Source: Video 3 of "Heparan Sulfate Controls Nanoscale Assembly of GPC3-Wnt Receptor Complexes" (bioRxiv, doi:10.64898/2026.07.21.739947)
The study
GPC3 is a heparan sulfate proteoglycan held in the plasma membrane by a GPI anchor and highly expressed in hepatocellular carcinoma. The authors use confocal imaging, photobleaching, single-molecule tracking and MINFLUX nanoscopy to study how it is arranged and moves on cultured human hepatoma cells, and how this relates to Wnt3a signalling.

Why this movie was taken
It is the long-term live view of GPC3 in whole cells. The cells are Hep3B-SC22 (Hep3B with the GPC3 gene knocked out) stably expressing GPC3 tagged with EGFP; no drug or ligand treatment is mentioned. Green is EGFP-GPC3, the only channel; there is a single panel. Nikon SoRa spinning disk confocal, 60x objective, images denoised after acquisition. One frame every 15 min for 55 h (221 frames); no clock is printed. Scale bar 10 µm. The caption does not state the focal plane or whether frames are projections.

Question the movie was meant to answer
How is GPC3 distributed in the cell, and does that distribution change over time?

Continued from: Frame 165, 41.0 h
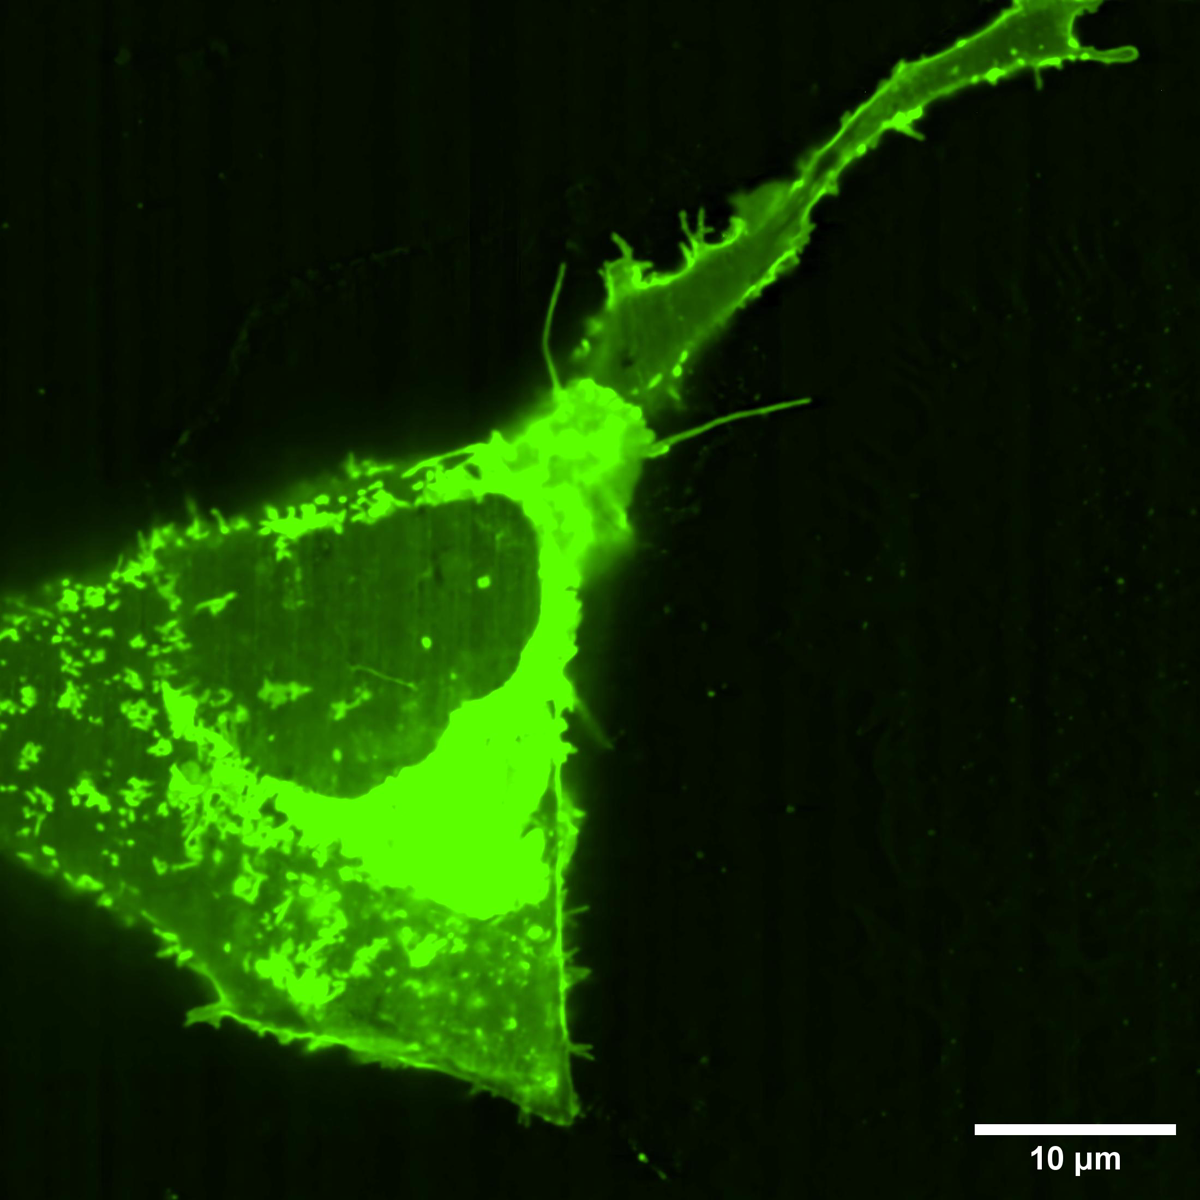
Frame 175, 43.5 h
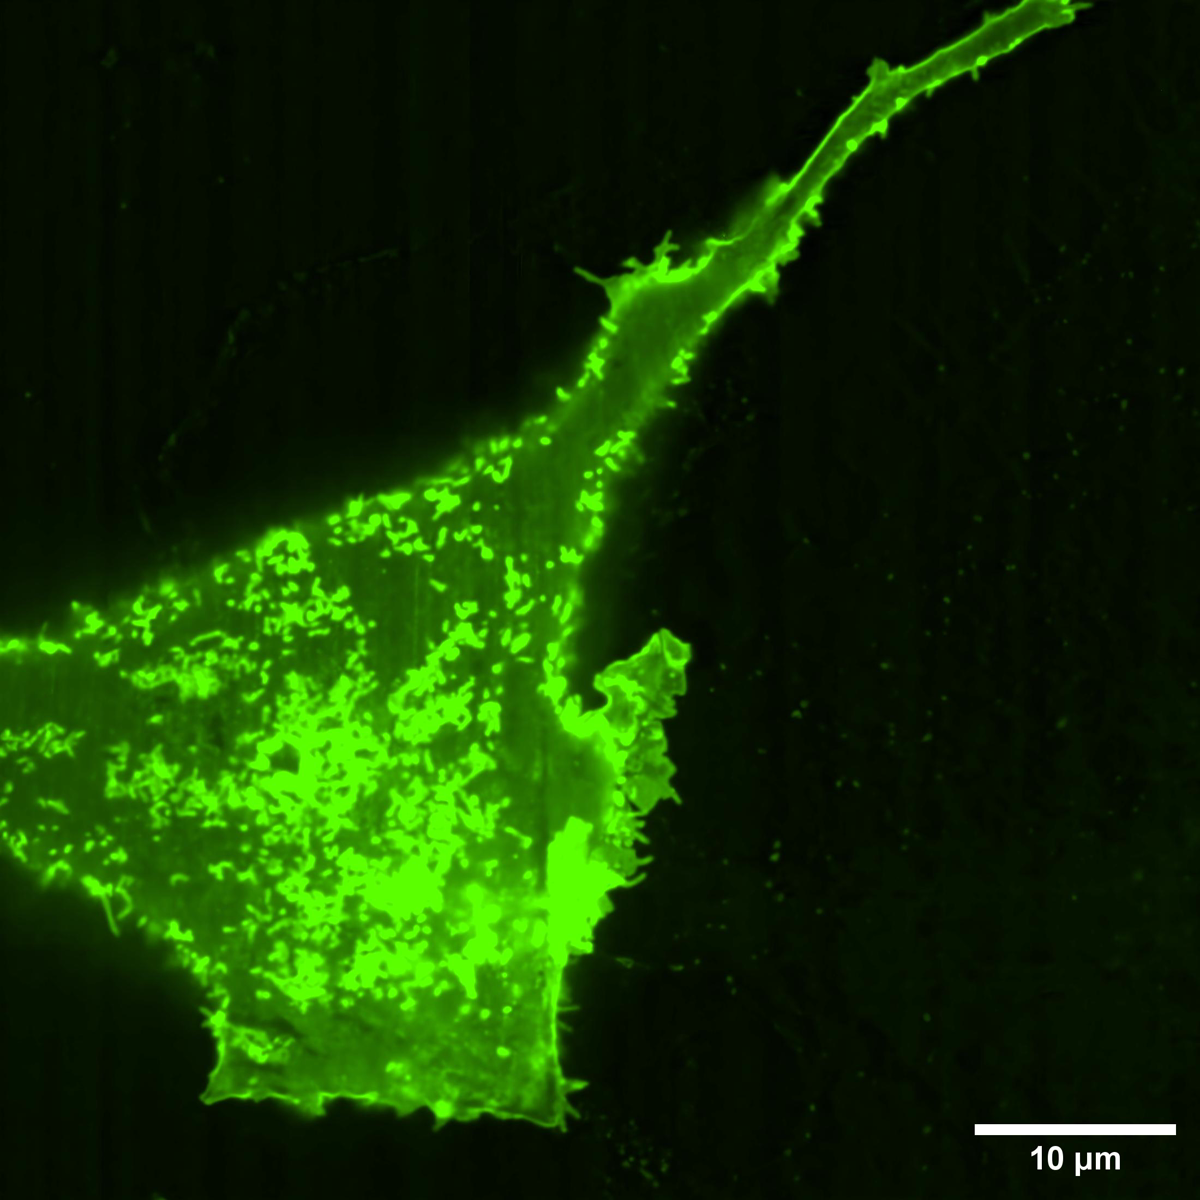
The cell ends its giant ruffle within 15 minutes, and GPC3-bearing rods refill the clearing as fast. By 41.2 h the crescent has broken into two smaller masses and short rods cover much of the former smooth area. Such rapid collapse and refilling favours a circular dorsal ruffle over nuclear position or a lasting height change, and shows microvilli and folds rebuilding quickly. The body and process are plainly continuous again, so the folded mass had only hidden their junction.

Another folded mass grows to about 10 µm across toward the lower end at 41.8–42.0 h and breaks into rods and clumps by 42.2 h, so smaller ruffling continues. That end's trailing corner advances about 4 µm and squares off the margin. Meanwhile the terminal fan of the process narrows by 42.2 h, trailing a thin fibre, and from 42.8 h its end lies out of view. The shaft slims near its base, probably under tension, though small ruffles still flare along it.

By 43.5 h the taut side throws out a jagged, GPC3-coated sheet about 16 µm long and 6 µm deep, absent at 43.2 h. A faint line marks the old edge beneath it, perhaps an actin cable the new protrusion overran. Whether it adheres is not yet clear.

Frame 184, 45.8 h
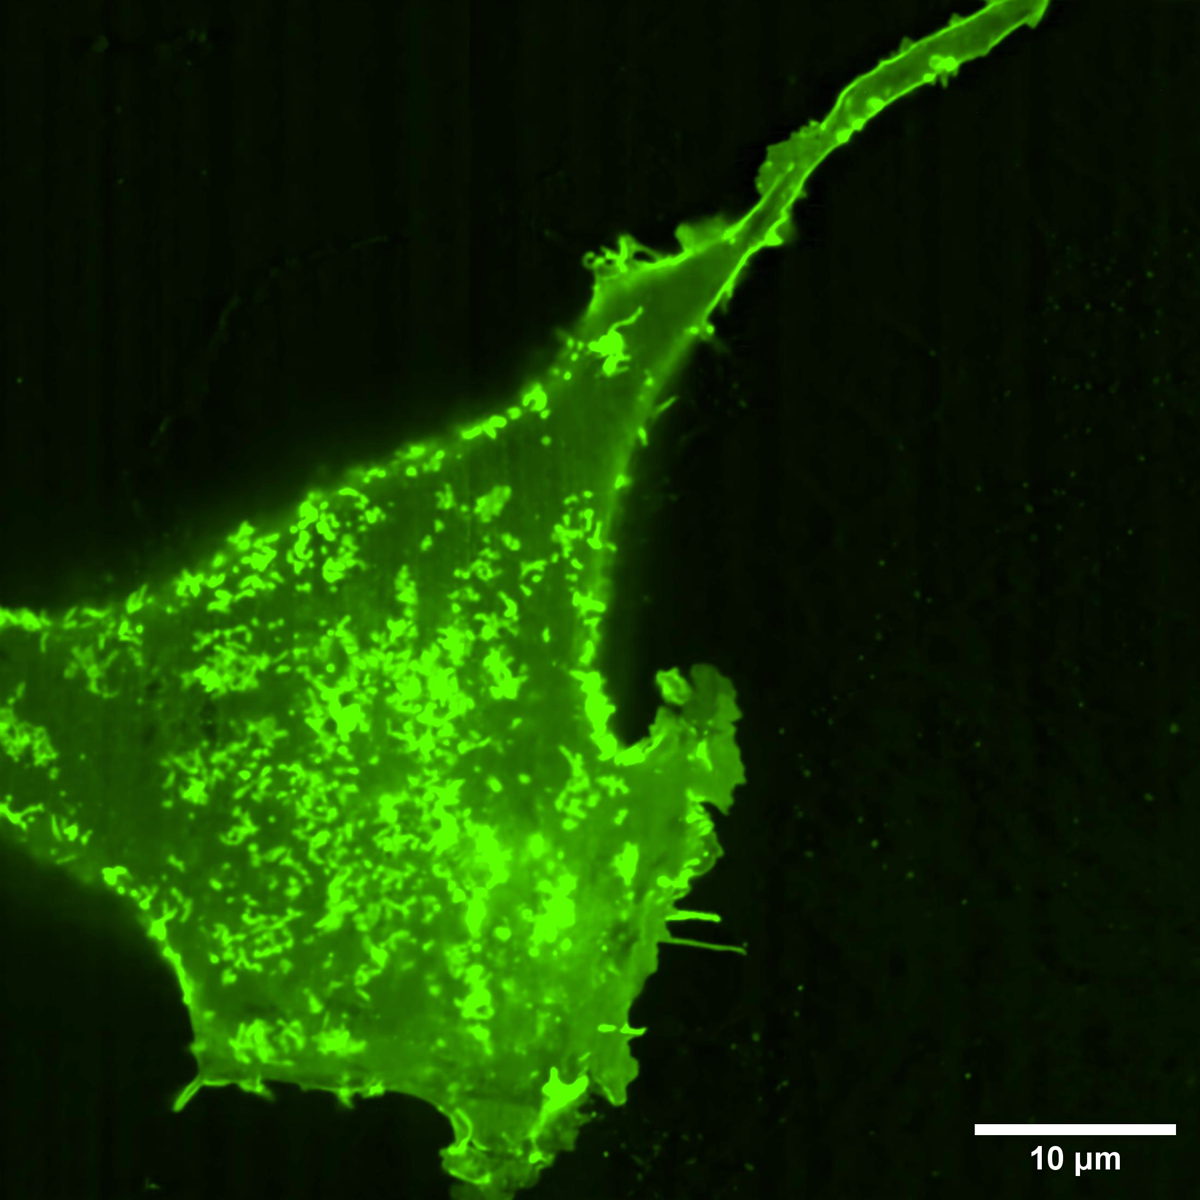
The cell gains ground on its formerly taut side by repeated trial protrusions, carrying GPC3 out with the new membrane. The sheet seen at 43.5 h had mostly collapsed by 44.0 h into a small lobe and spikes, and a pointed flap at 44.2 h lost its tip by 44.5 h. Neither retreat was complete: the margin kept about 2–3 µm beyond the old edge. From 44.8 h it advances again and stays, and by 45.8 h much of it lies about 6–7 µm out, with a ruffled lip reaching further. New adhesions probably stabilised these sheets step by step, since dark streaks lie behind the margin by 44.8 h, though none is proven to be an adhesion.

GPC3-bearing rods already populate the gained area by 45.0 h, while the dense central mats loosen by 45.8 h. Spreading may draw on this folded membrane, but mats also loosened earlier without such an advance.

The nearby lower corner, fairly steady until 45.5 h, then throws out a folded, GPC3-rich lobe. The long process stays attached, and a flare near its base at 45.5 h largely subsides by 45.8 h.

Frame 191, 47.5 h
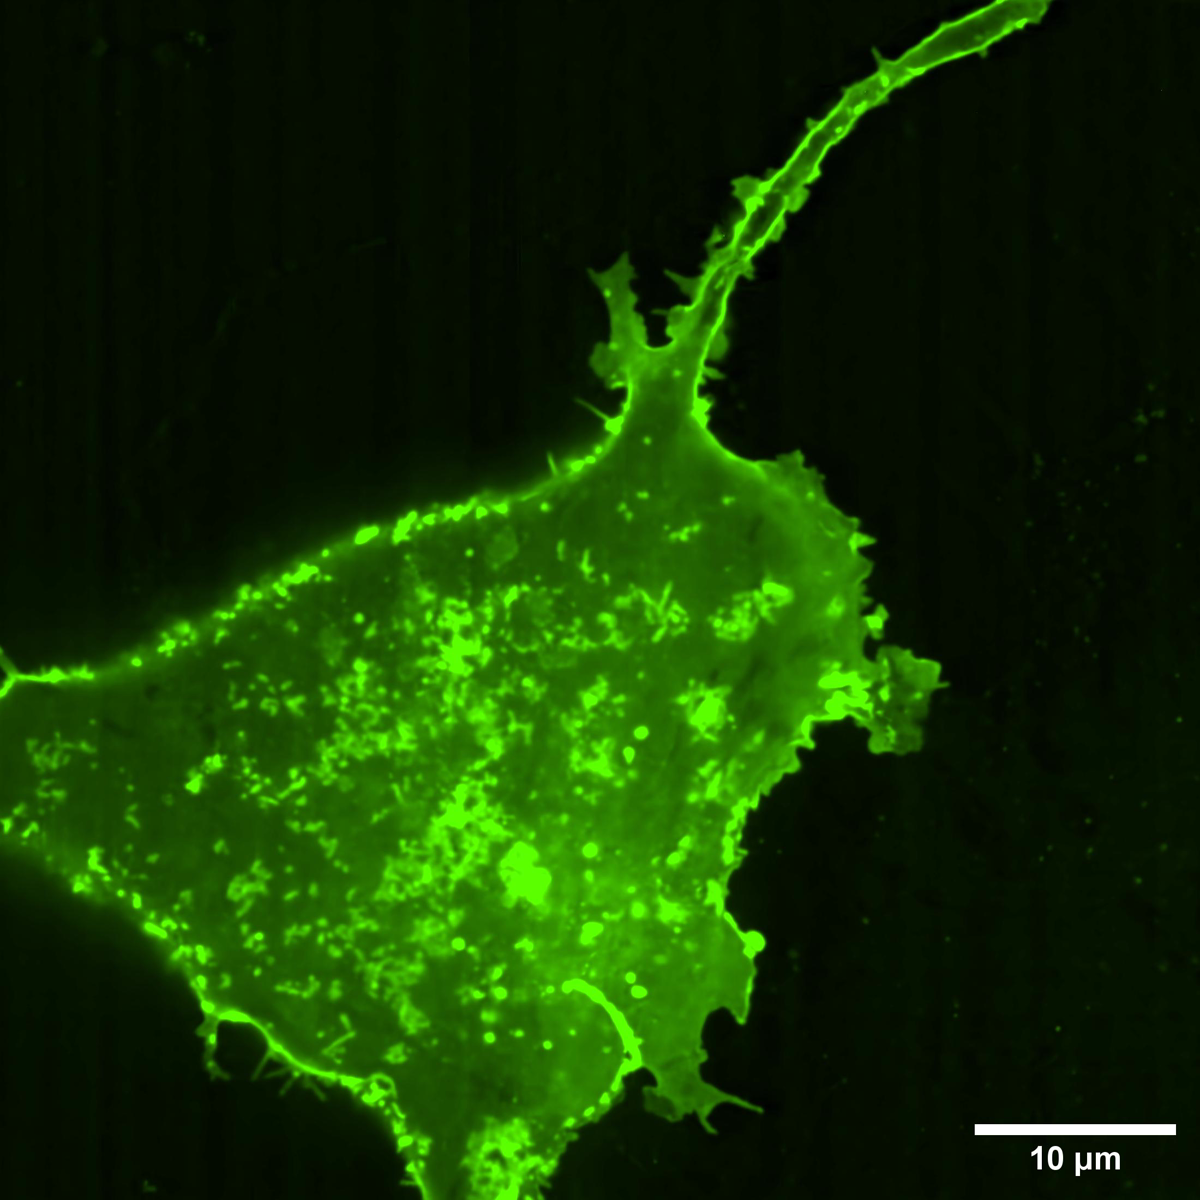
The cell turns its trial protrusions into a lasting advance, filling the bay beneath the long process with new GPC3-bearing surface. The lobe on that side lengthens into a folded arm by 46.2 h and thins to a finger by 46.5 h, but instead of failing it broadens into a flat sheet by 47.0 h. By 47.5 h the margin has advanced about 12 µm. Dark, slanted streaks lie behind the new edge from 47.0 h, consistent with adhesions stabilising it. GPC3 is diffuse there, with few rods at first, so membrane arrives flat and folds follow; older rod mats thin into patches, which may mean their folded membrane is being drawn on.

Meanwhile, the lower lobe becomes a tail leaving the field from 46.2 h. The curved GPC3-rich line beside it at 47.5 h is probably a fold where sheets overlap. The process base narrows and sprouts a short side branch, while the lower margin opposite retracts, leaving spikes. Small round bodies appear from 47.2 h; whether they are vesicles or swollen surface protrusions is unclear.

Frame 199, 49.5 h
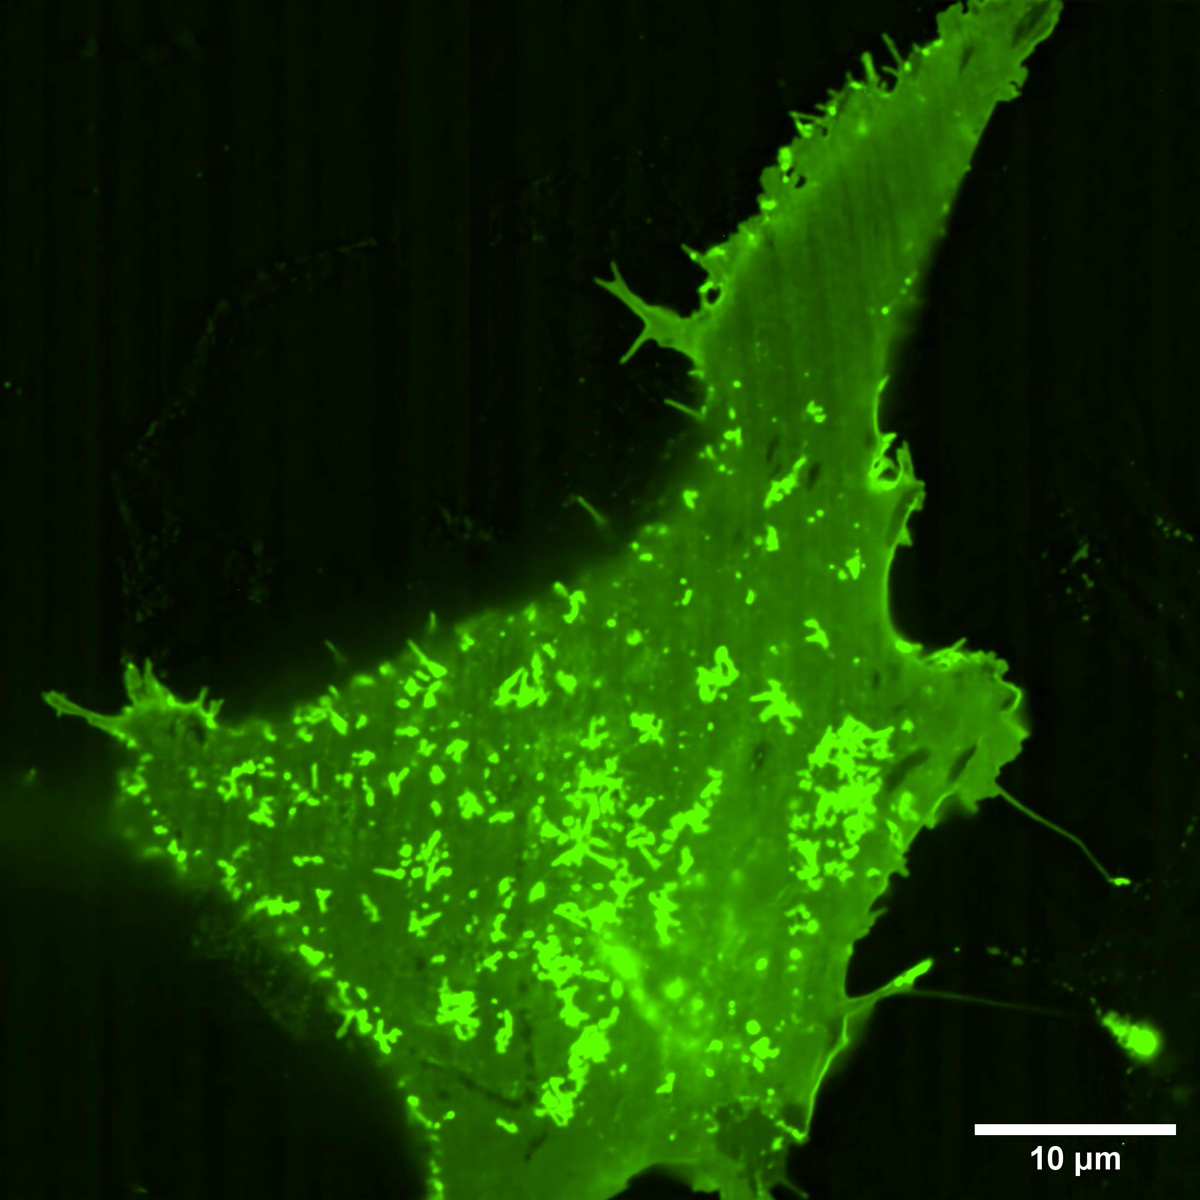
The cell shifts membrane, and probably cytoplasm, into its long process while its opposite arm shrinks. The process base is only slightly thicker by 48.5 h; then within 15 minutes most of the thin shaft swells from about 3 to 7 µm, reaching roughly 8–9 µm across by 49.5 h. The opposing arm was already narrowing where it leaves the field, from about 12 µm at 47.8 h to 7 µm at 48.5 h, and its blunt, spiky end is in view by 49.2 h. Withdrawal there therefore began before the process widened, so it may have fed the front as much as the front's traction freed the rear. A haze still runs outward from the spiky end, so some of the arm may remain attached above the substrate. Diffuse GPC3 fills the widened process but rods stay scarce, while those over the body become coarser, sparser clumps, again separating membrane supply from fold formation.

On the side beneath the process, one lobe persists with dark oval streaks behind it, probably adhesions. A lower lobe, edged by a GPC3-rich fold at 48.8 h, fails by 49.2 h, and a fibre bearing a round GPC3-rich body is left there. This body then moves about 6 µm outward, so it is unlikely to be a firmly anchored migrasome; a loosely tethered membrane fragment is possible.

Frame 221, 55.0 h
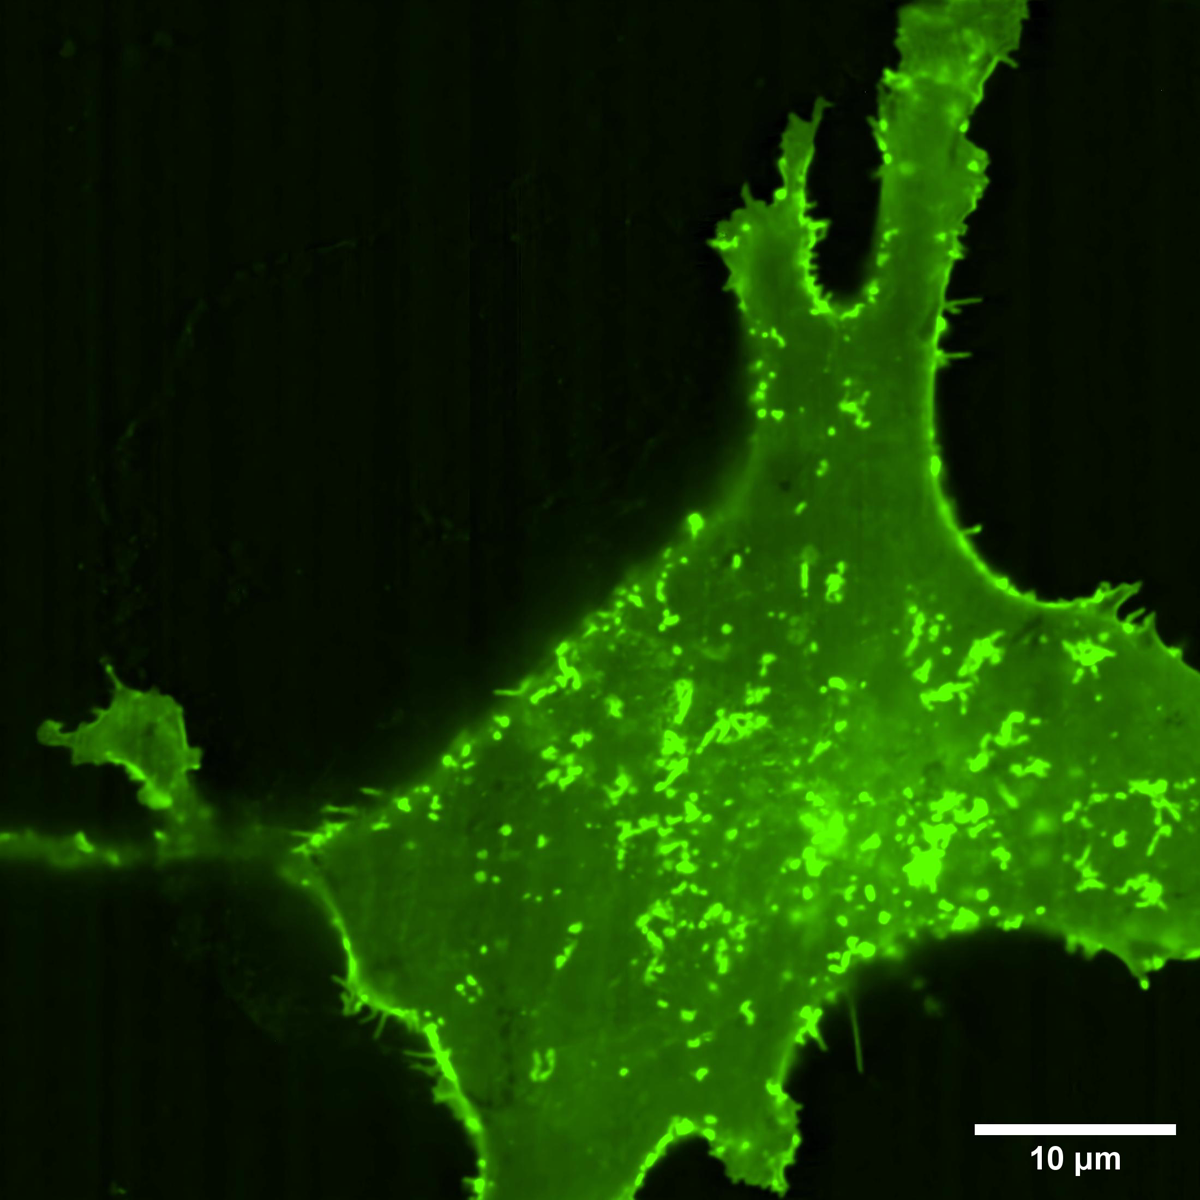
The cell switches fronts. The process narrows at its base by 51.2 h and splits into two arms by 54.8 h. Beneath it, the lobe makes short trial protrusions until folds and spikes mark its edge at 53.2 h. A ruffled lip leads out at 53.8 h, and by 54.0 h a broad, smooth sheet has advanced at least 13 µm and out of view, probably driven by branched actin. Diffuse GPC3 fills it at once, but rods begin to populate it only at 54.2–54.5 h and are widespread by 55.0 h, again showing that folds follow membrane. The central haze moves the same way, as if the cell bulk follows.

The opposite end re-extends out of view by 50.2 h, along the line of the haze left there, which favours a retained attachment. It then becomes a tail. By 55.0 h its hazy, thinned shaft, probably lifted off the substrate, still joins an end lobe lying where the corner stood at 49.5 h, suggesting retained adhesion.

Over 55 h, GPC3 stays across the surface while its bright patterns track membrane folding; no lasting clustering or bulk internalisation is evident.

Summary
GPC3, held by its GPI anchor, behaves as a mobile coat that goes wherever the plasma membrane goes. At 0 h it covers a spread hepatoma cell diffusely and lights up filopodia and short rods, probably microvilli and folds. These rods mass, disperse and regrow within tens of minutes. Probable actin-driven ruffles repeatedly pile up GPC3-rich membrane (10.5, 11.5–12.0, 37.2, 39.5 and 41.0 h), while diffuse GPC3 persists where folds clear. From about 13 to 18 h, a tall mass fills the neck and then returns to the body. At 18.8 h the cell rounds within 15 minutes, leaving GPC3-coated retraction fibres. It blebs at 20.8–21.2 h and re-spreads over those fibres by 22.8 h. This fits mitotic rounding, and the visible GPC3 signal afterwards is only about 60% of that before, but no division is seen. The cell then extends a long process (34.2–34.8 h), rebuilds its other margins by trial protrusions, and by 55 h has advanced a new sheet and forked the process. New surface usually carries diffuse GPC3 first and rods later.

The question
GPC3 lies across the whole visible surface, including filopodia, retraction fibres, ruffles and bleb rims. It stays there through 55 h, while its bright patterns are constantly rearranged with cell shape and folding. Compare the scattered rods at 0 h, the patches and neck mass at 14.5 h, the bright rim at 21.2 h, the crescent at 41.0 h and the clumps at 55.0 h. Its diffuse brightness rises about 2.5-fold over the first 12 h, falls across rounding, then stays fairly level; more surface protein is possible, but focus or illumination could contribute. The movie answers clearly that the protein remains surface-wide and dynamic, but only partly whether it concentrates anywhere. The authors' caption describes short bundles or local domains; without a membrane marker, these cannot be separated from stacked membrane, and saturation and focus limit comparisons. Nor is an intracellular pool excluded: the study's photobleaching movie shows bright mCherry-GPC3 well inside the cell outline, and EGFP dims in acidic lysosomes, so slow endocytosis could pass unseen.

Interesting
1. The cell leaves GPC3-bearing membrane behind, and round bodies swell on its fibres (18.8–22.8 h). Specks outlining the flank abandoned at about 27 h are still there at 55 h, and the later process follows another such line. These may be migrasomes and residues that carry GPC3 to other cells or mark a path. Deposition is near certain, migrasome identity moderate, guidance speculative. Test with TSPAN4 labelling and electron microscopy, then by removing or patterning the deposits.

2. Dark streaks persist for hours, are not seen while the cell is round, and return by 23.0 h. Adhesions may exclude GPC3, perhaps through its bulk or heparan sulfate, though focus affects when they show. Confidence is moderate. Test with paxillin in TIRF, a membrane dye, and GPC3 lacking its sugar chains.

3. Large ruffles clear rods, which return within about 15 minutes (41.0–41.2 h), while diffuse GPC3 remains. Folds may be a rapidly recycled membrane reservoir that changes how much GPC3 faces a ligand locally. In Hep3B, circular dorsal ruffles also serve as platforms for growth-factor AKT signalling (PMC9264614), so they could gather GPC3 near active receptors. The clearing is clear; the function is a guess. Test with actin and membrane markers, faster z-stacks, Arp2/3 inhibition and labelled Wnt3a.

